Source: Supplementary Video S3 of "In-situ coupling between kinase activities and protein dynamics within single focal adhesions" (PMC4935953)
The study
The authors target FRET biosensors for the kinases Src and FAK to focal adhesions (FAs), and film live cancer cells adhering to fibronectin to relate kinase activity to FA dynamics.

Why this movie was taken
It is part of the characterisation of the FAK biosensor. One MDA-MB-231 human breast cancer cell expresses FAT-FAK (ECFP and YPet FRET pair, with the FA-targeting domain of FAK). Cells were held in suspension for 1 h, then transferred to fibronectin-coated glass and imaged with a 100x objective. Single panel: colour shows the ECFP/FRET emission ratio, cool colours low and warm colours high; a higher ratio reports more FAK activity. The FAK inhibitor PF228 (1 µM) is added during imaging; the label "+PF228" is printed in the last frame. The printed clock runs from 0.0 to 124.7 min over 87 frames (about 1.5 min per frame on average; regular spacing is not stated). No scale bar is visible in the first or last frame.

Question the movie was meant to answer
Does the biosensor ratio change, where and when, as the cell adheres, and does it respond to the FAK inhibitor?

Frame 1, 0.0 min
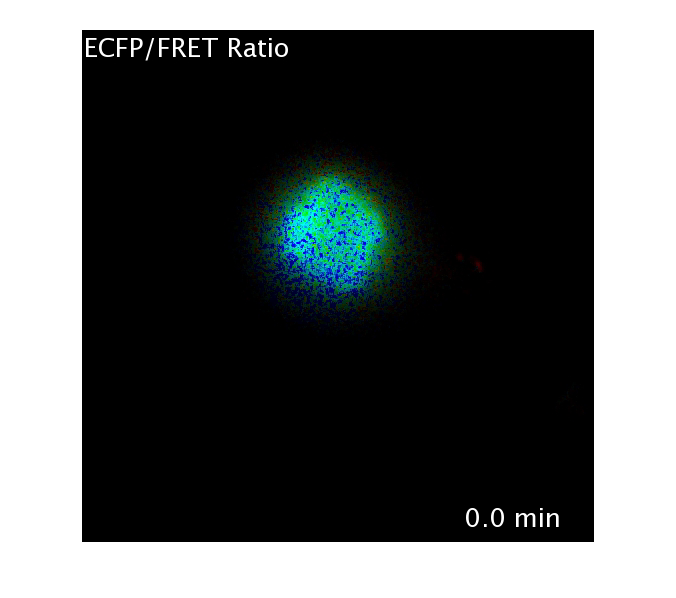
The breast cancer cell has only just met fibronectin and is still rounded, with no visible adhesions, so its FAK signalling should be near its starting level. Normally, integrins bind fibronectin, cluster, and recruit talin and paxillin to link the matrix to actin. FAK docks there through its FAT domain, is released from autoinhibition by its FERM domain, autophosphorylates at Tyr397 and recruits Src. Together they drive adhesion turnover and spreading.

FAT-FAK borrows that docking domain to sit in the same adhesions. In sensors of this type, phosphorylation of a substrate peptide makes it bind an attached SH2 domain, which reduces FRET and raises the ECFP/FRET ratio. The movie tests whether this rises as adhesions form, and whether PF228, which blocks FAK's catalytic site, reverses it.

Now the sensor fills a compact, roughly circular body, with no discrete plaques and no lamella. Its ratio is mostly low to intermediate, which fits an hour in suspension without integrin engagement. The blurred outline probably reflects a tall cell barely touching the glass. The pixel-to-pixel speckle, and the scattered higher values in the dim rim, are best read as ratio noise where signal is weak, not as local FAK activity.

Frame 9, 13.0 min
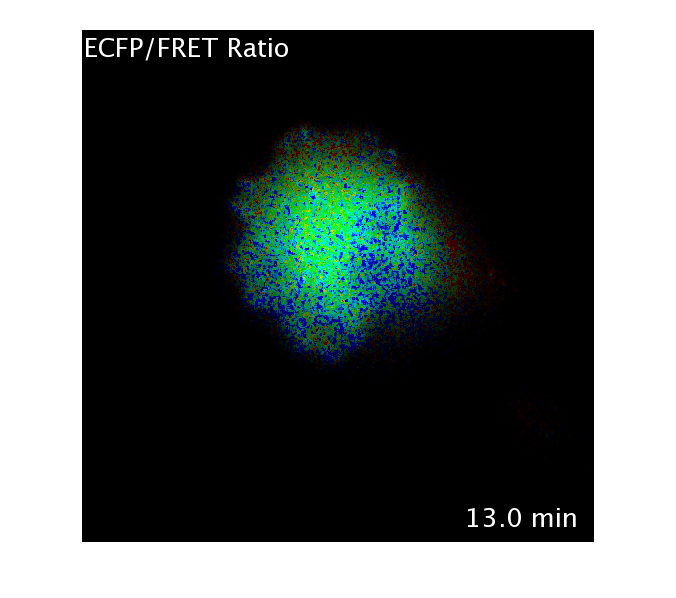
The cell has engaged fibronectin and begun to spread, and its FAK reporter is starting to rise modestly. By about 5 min most of its blurred outline has sharpened into a defined edge with a small protrusion. By 11 min the margin has broken into several broad lobes, which keep advancing to 13 min. One flank stays hazy, so it is probably still lifted off the glass. Integrin binding probably activates Rac and Arp2/3, letting actin polymerisation push the lobes outward, though some could begin as pressure-driven blebs.

From about 7 min the FAT-FAK ratio over much of the cell body shifts from low toward intermediate, and this persists, as expected if early integrin clusters are activating FAK. The rise is uneven, because an off-centre region stays low. No discrete plaques are visible, so it cannot be assigned to adhesions, and flattening into focus could contribute. High values at the dim margin remain unreliable.

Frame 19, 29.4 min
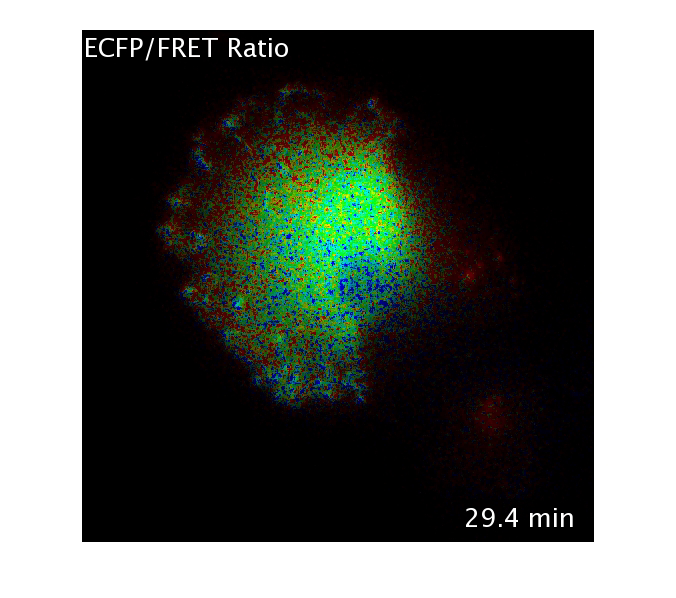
The cell now builds its first recognisable adhesions as it spreads a thin lamella over fibronectin. Its lobes merge into a broad, scalloped front that advances fairly steadily on all sides but the hazy flank, which is probably still poorly attached. FAT-FAK gathers into small clusters along this front by about 21 min. By 29 min some sit at the edge and others just behind it, as expected if new adhesions form at the advancing margin while older ones stay anchored. Integrin clustering with talin and paxillin probably supplies the docking sites for the FAT domain.

The clusters read low to intermediate, no higher than their surroundings, so sensor recruitment is clear but strong FAK activity within them is not. Activation may lag behind docking. The lamella around them shifts to higher values, but its signal is weak, so this may be noise. In the thicker body, the low-ratio region shrinks, extending the modest rise seen earlier.

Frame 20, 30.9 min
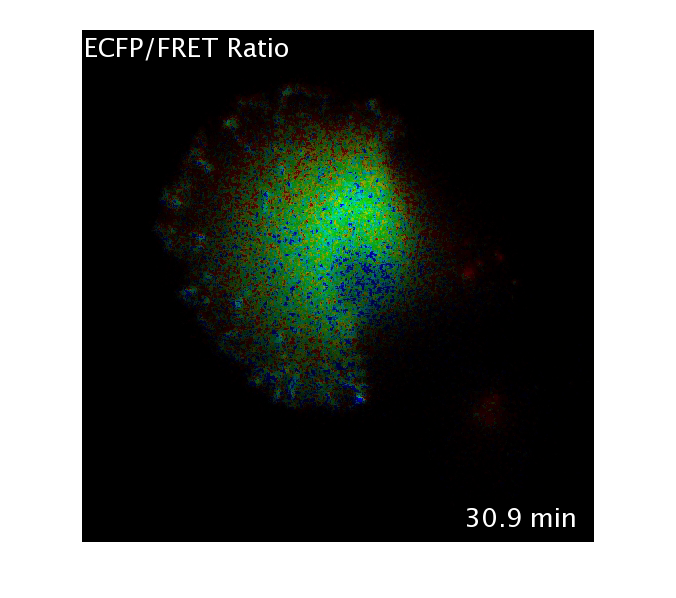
The adhesions hold their ground over this minute and a half. FAT-FAK clusters along the scalloped front, and the few just behind it, keep nearly the same positions. This is what clusters anchored to fibronectin through integrins should do, rather than patches of ruffling membrane. They still read low to intermediate, so docking continues without clear strong FAK activity. The dim lamella edge cannot be placed well enough here to say whether it advances.

The cell body dims by about a fifth while its ratio hardly changes. The clusters now stand out more clearly against it, so a small focus or illumination change is likelier than sensor loss or a fall in kinase activity. The steady ratio also shows that a brightness change of this size does not by itself move the reading, which makes the modest rise since landing easier to believe. The off-centre low-ratio region stays about as small as it was a frame ago.

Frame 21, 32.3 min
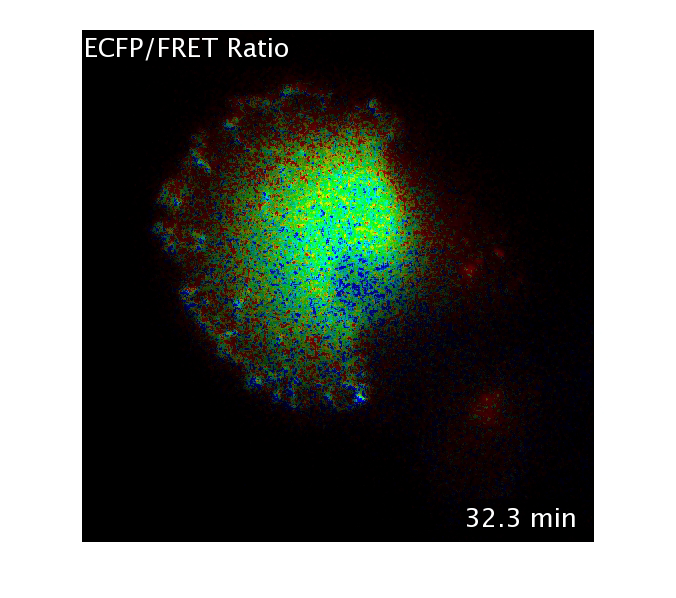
The cell keeps its young adhesions anchored while FAT-FAK stays docked in them. Most clusters along the scalloped front hold position, while the edge has crept a little farther out than at 29.4 min, the last frame of similar brightness. On the flank opposite the hazy side, two neighbouring spots now read as one short streak pointing roughly toward the cell centre. This could be an adhesion lengthening as actomyosin pulls on it through talin, but the overall signal has also brightened, so it may only be easier to see. The same caution applies to faint clusters now visible along the lower front.

The cell body regains its brightness within one frame, and the dim haze outside the cell brightens too, which supports focus or illumination as the cause of the earlier dimming. The body's ratio stays mostly intermediate, the off-centre region remains low, and the clusters still read low to intermediate. There is no convincing new FAK activation.

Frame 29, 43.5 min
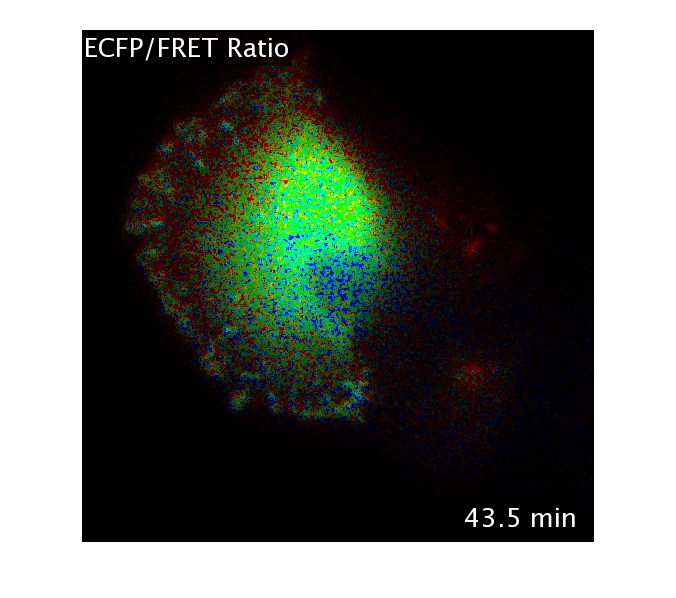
The cell now spreads asymmetrically. Its lamella advances steadily away from the hazy flank, without an obvious pause, and the thick body shifts the same way. Between about 39 and 42 min the upper corner next to that flank pulls in, briefly leaving its spot behind as an isolated point at 40.6 min before that too disappears. A smooth, sloping margin remains. Actin polymerisation probably drives the slow front, while myosin contraction probably pulls the membrane off a weakly held adhesion.

The short streak persists, so it was not just brightening. It stays nearly fixed as the edge moves past it, then shrinks to a spot, as expected of an anchored adhesion that is turning over. A new, roughly radial streak appears at the foremost edge, probably where fresh integrin clusters come under actin tension.

FAT-FAK in most clusters, along the front and at the lower corner, climbs from low toward intermediate ratio, while the body's ratio changes little. That is what FAK activation building within docked adhesions would look like, although the clusters are dim and lie in a lamella that reads high, so mixing with it may contribute. The body stays mostly intermediate, with its low-ratio region intact. No PF228 label has appeared.

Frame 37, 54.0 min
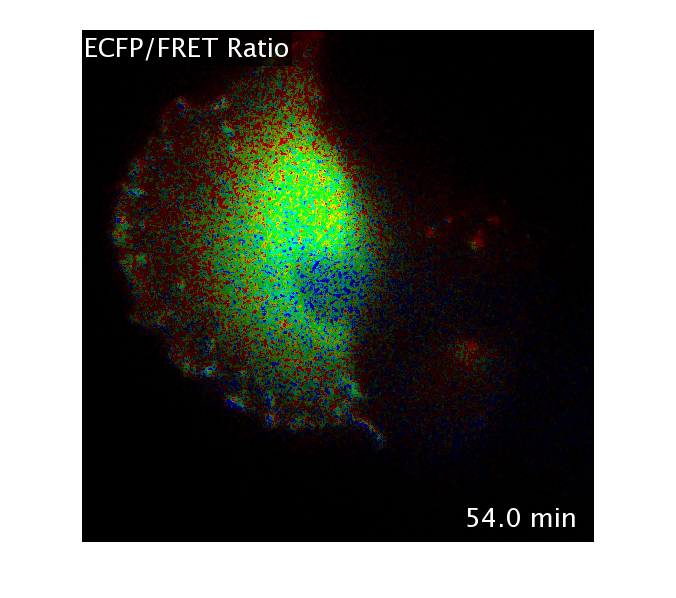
The cell keeps spreading away from its hazy flank and turning over adhesions at the front. Its lamella advances slowly, most toward the lower front, and widens while the thick body lags. The radial streak at the foremost edge thins and breaks up just after 50 min and fresh FAT-FAK clusters sit at the new margin, so adhesions behind it are probably disassembling as integrins engage fibronectin farther out.

The lower corner beside the hazy flank narrows and, from about 47 min, sends out a thin process. Its tip passes the old margin, so extension of a filopodium-like process fits better than a retraction fibre alone.

FAT-FAK in the foremost clusters keeps climbing within the intermediate range, and the brightest part of the body shifts slightly higher too. This fits FAK activity building as adhesions age and are replaced, but gradual YPet bleaching, or mixing with the high-reading lamella, could also contribute. The low-ratio region persists. Clusters along the lower edge and the thin process stay mostly low, so the earlier rise at the lower corner did not continue and activation, if real, is uneven around the cell.

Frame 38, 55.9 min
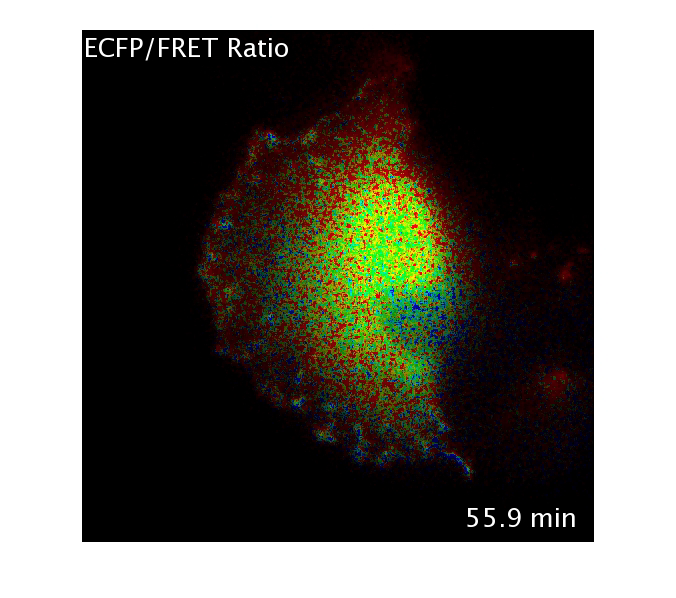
The cell stays anchored while its FAT-FAK ratio rises abruptly. The whole scene shifts together: the front clusters, the tip of the thin process and the detached specks beyond the hazy flank keep the same spacing. The field was therefore repositioned and the cell did not migrate. The adhesions held their places, and the scalloped front barely advanced. The shift also brings more of a dim extension beside the hazy flank into view, so it need not be new growth.

FAT-FAK in the body moves to the upper intermediate range, with more high-ratio pixels toward the lamella, and the low-ratio region shrinks. This could be rising FAK activity, but such a broad change coinciding with the repositioning may instead reflect focus, illumination or channel alignment. It must persist before it counts as activation. The clusters and thin process still read mostly low to intermediate, so the rise is not adhesion-specific. No PF228 label has appeared.

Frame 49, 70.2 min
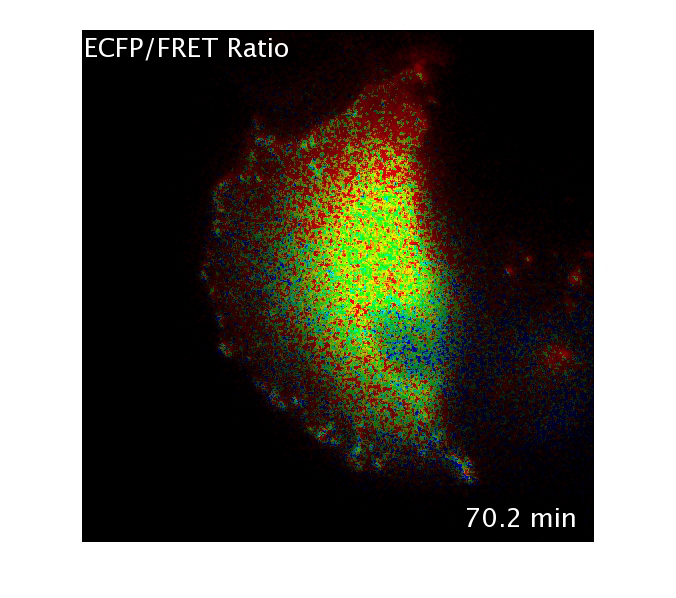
The cell is settling into a crescent shape, anchored at its two ends while the hazy flank between them draws in. That flank straightens gradually as its bulge flattens, probably because actomyosin tension pulls the poorly attached membrane taut. The extension at its upper end fills in, widens and gains a sharp edge, so it is actively spreading and not just newly in view. The lower process thickens into a stub, probably as actin and membrane fill it.

The opposite front has stopped advancing, though its adhesions keep remodelling. The upper-corner FAT-FAK cluster holds until about 65 min, then breaks up as the margin just below it indents.

The body's higher ratio persists and high-ratio pixels become more common, making sustained FAK activation more plausible, although bleaching or a lasting optical change since the field moved could contribute. Clusters along the front now read intermediate to fairly high, close to the body, whereas those along the lower edge and in the stub remain lower. FAK activity in adhesions therefore appears to catch up with docking, but unevenly, and mixing with the high-reading lamella cannot be excluded. The low-ratio region remains. No PF228 label has appeared.

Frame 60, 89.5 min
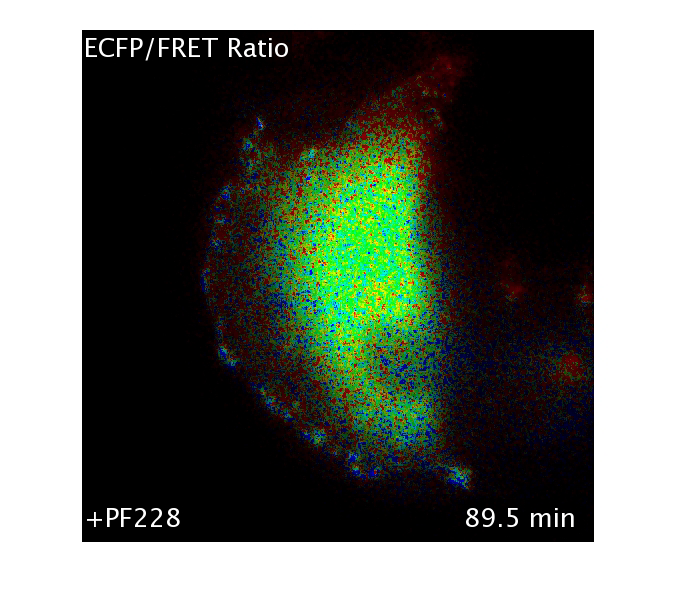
The cell's FAT-FAK ratio now drops in its adhesions and its body, as expected if PF228 blocks FAK's catalytic site and phosphatases strip phosphate from the sensor, letting FRET recover. Front clusters, intermediate to fairly high through 78.0 min, fall most and are already mostly low at 82.6 min, the first labelled frame after a longer gap. The body is lower too and falls further by 84.6 min; both recover slightly by 88–89 min. YPet bleaching would push the ratio the other way, so the reversal suggests that part of the earlier rise was FAK activity, including at adhesions.

The clusters look softer at 82.6 and 84.6 min and sharpen from 86.9 min, when the field shifts slightly. Their ratio stays low once sharp, so focus alone does not explain the drop, and the off-centre low region only dips briefly. The study's single-adhesion movie (S6), which appears to follow one front cluster of this cell, shows the same fall. The clusters stay in place, which fits docking through FAT independent of kinase activity.

The crescent and its front hold, while the upper extension lengthens. FAK inhibition has therefore not visibly caused detachment or collapse, and any slowing of adhesion turnover would need longer to judge.

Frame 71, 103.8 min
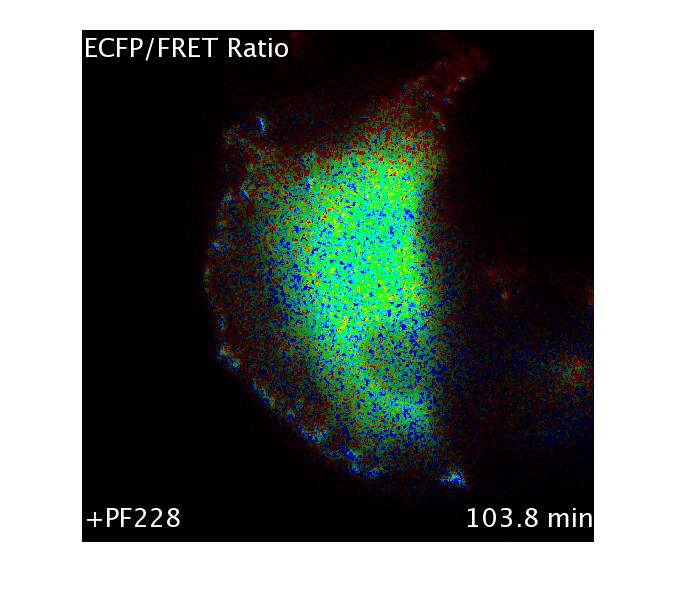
The cell keeps losing FAK reporter signal under PF228, then settles at a lower level, as expected if FAK stays blocked while phosphatases continue to dephosphorylate the sensor. FAT-FAK in the body falls within the intermediate range to its lower end by about 95–97 min, then changes little through 103.8 min, so the slight recovery suggested at 89.5 min was not sustained. A gradual decline and plateau fit sustained inhibition better than a brief focus disturbance. The off-centre region falls as well, but less, so the body now reads close to it.

Front clusters remain docked and read low, with little displacement, and several grow larger. The study's single-adhesion movie (S6), which appears to follow one of them, shows its sensor signal rising too. Recruitment therefore outlasts the loss of FAK activity, and slower disassembly could explain the growth. The edge is not frozen: from about 95 min the upper corner pushes out a small second lobe beside a streak that stays put, and the upper extension lengthens slightly. Actin-driven protrusion therefore continues locally, probably through integrin–Rac signalling that needs little FAK catalysis. The steadier front itself cannot be credited to the drug, because it had already stalled.

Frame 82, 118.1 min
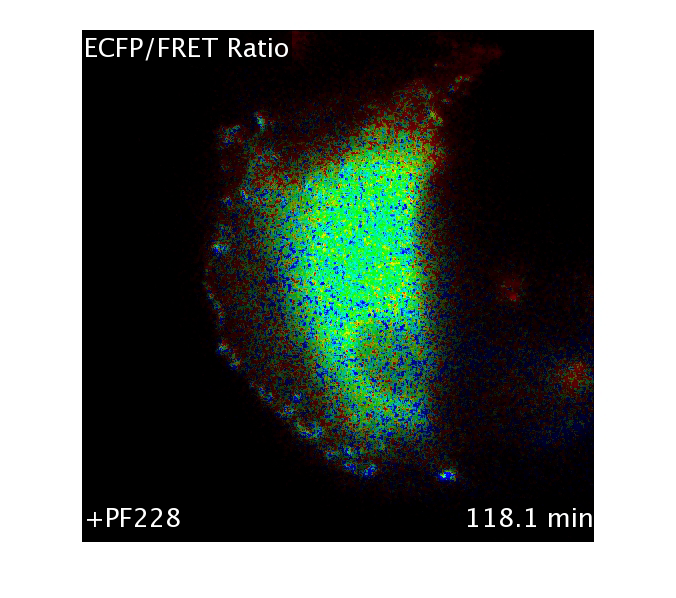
The cell holds its anchored crescent while FAK stays inhibited. The body's FAT-FAK ratio stays below its pre-drug level, roughly 35 min after the label was first seen. It edges up slightly from about 112 min, a change small enough for YPet bleaching or normal flicker, so it is not evidence of escape from PF228.

Front clusters stay docked and mostly low in ratio, and the edge barely moves. The best-resolved one is largest at about 108 min and then shrinks, and a few spots lie just behind the lower front, so adhesion remodelling probably continues without much FAK catalysis. The lower process draws in slightly and its streak condenses to a spot, probably as actomyosin pulls on a weakening adhesion. The upper extension creeps outward, so protrusion persists locally.

The off-centre region is roughly oval and about half as bright as the body, so it is probably the nucleus largely excluding the sensor. Its low ratio is not simply a dim-signal effect, because cytoplasm that is as dim or dimmer tends to read higher. It fell less under PF228 than the body did, as expected where little of the signal reports FAK.

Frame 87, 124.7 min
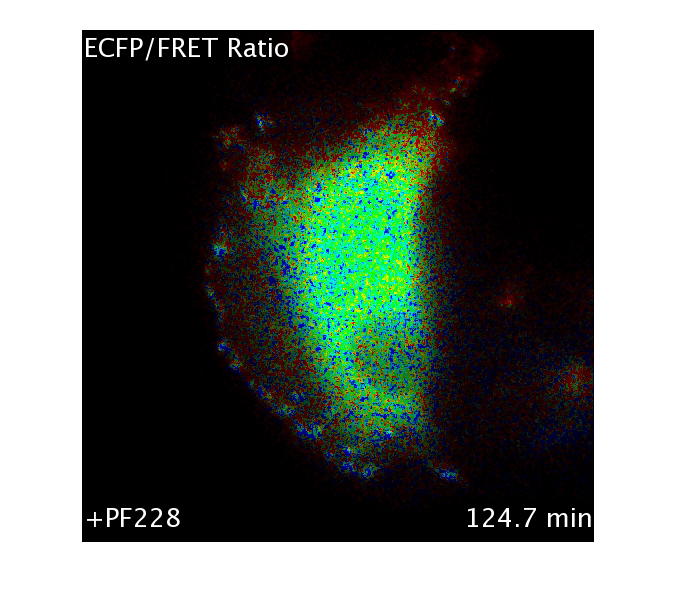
The cell ends the movie still anchored, with FAK activity apparently still suppressed about 42 min after the PF228 label was first seen. The body's FAT-FAK ratio only flickers around its reduced, intermediate level, so the slight rise noted at 118.1 min does not grow into a recovery.

FAT-FAK clusters along the front stay docked and mostly low in ratio, and the edge is almost still, so these adhesions can persist without much FAK catalysis. The lower process keeps its bright spot until 123.3 min, then the spot looks dimmer and more drawn out. The faint tip of the upper extension also seems to draw in slightly. Both could be early adhesion weakening, but a single final frame cannot show that.

Overall, the ratio rose during spreading and fell with PF228, in the body and, more sharply, in the adhesion clusters. That supports a FAK-dependent signal that includes the adhesions, but in one cell with no visible washout or vehicle control, and with dim clusters that mix with the surrounding lamella.

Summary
A breast cancer cell landing on fibronectin engages integrins, which recruit talin, paxillin and FAK. Actin polymerisation extends the lamella while myosin probably tensions the anchored adhesions. FAT-FAK docks in these adhesions, and its ECFP/FRET ratio reports phosphorylation by FAK. The cell began rounded, with a low to intermediate ratio and no visible adhesions (0 min). It pushed out lobes by 11–13 min, as the body's ratio rose modestly from about 7 min. FAT-FAK clusters appeared along a scalloped front by about 21 min, then shifted outward as the lamella advanced steadily to about 54 min, probably through turnover. Their ratio started low and climbed, reaching intermediate to fairly high values along the front by 58–78 min but staying lower along the lower edge. One flank never spread properly and drew taut, leaving a crescent by about 70 min. The body's ratio stepped up at 55.9 min, when the field was repositioned, and stayed high through 78.0 min. Clusters and body were both lower by 82.6 min, the first frame labelled PF228, and the body reached a reduced plateau by about 97 min. Front clusters persisted to 124.7 min, several of them growing after the drug, and the edge moved only locally.

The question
The movie answers this largely. The ratio rises during spreading in the body (compare 0.0, 30.9 and 54.0 min, then 55.9–78.0 min) and in the adhesion clusters (23, 43.5 and 58.5 min). Both fall after PF228, the clusters more sharply (78.0 against 82.6 and 84.6 min), and stay below their pre-drug level to 124.7 min. The fall opposes the drift expected from YPet bleaching and persists when the clusters are sharp again at 86.9 min, so it supports a FAK-dependent signal that includes adhesions. The study's single-adhesion movie (S6), apparently of a front cluster of this cell, shows the same fall. A FAT-Src cell carrying the same clock but no drug label (S1) keeps rising through 82.6 min. In other cells a related membrane-targeted FAK sensor also rises on adhesion and falls promptly with PF228 [PMC6382294]. The rise is less secure, because flattening, bleaching, mixing with the lamella and the repositioning at 55.9 min could contribute. Drug addition falls in a gap between frames, and this is one cell without a visible vehicle control or washout.

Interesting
New clusters hold docked sensor at a low ratio, and their ratio climbs over the next half hour or so. FAK activation may lag docking, or phosphatases may hold the sensor down at first. Crowding between neighbouring sensors could also lower the ratio, but FAT-Src clusters read higher than the body in S1, so crowding alone is an unlikely cause. The climb is clear along the front; its cause is unknown, and the lower edge lags. A non-phosphorylatable sensor, acceptor bleaching and background-corrected TIRF would separate these.

Adhesions persist and several enlarge under PF228, and the upper corner forms a lobe from about 95 min. FAK catalysis may be dispensable for maintaining adhesions, with scaffolding sufficient, and losing it may slow disassembly. I am confident they persist but unsure why, because the front had stalled by about 57 min and one cluster was already growing before the drug. Cluster lifetimes could be compared across PF228, vehicle and kinase-dead FAK rescue, with pTyr397 checked.

The cell polarises without an obvious external cue, its unspread flank becoming a taut edge between two anchored ends. Uneven early attachment may set its axis through myosin tension. The shape change is clear; the mechanism is a guess. Blebbistatin or patterned fibronectin would test it.

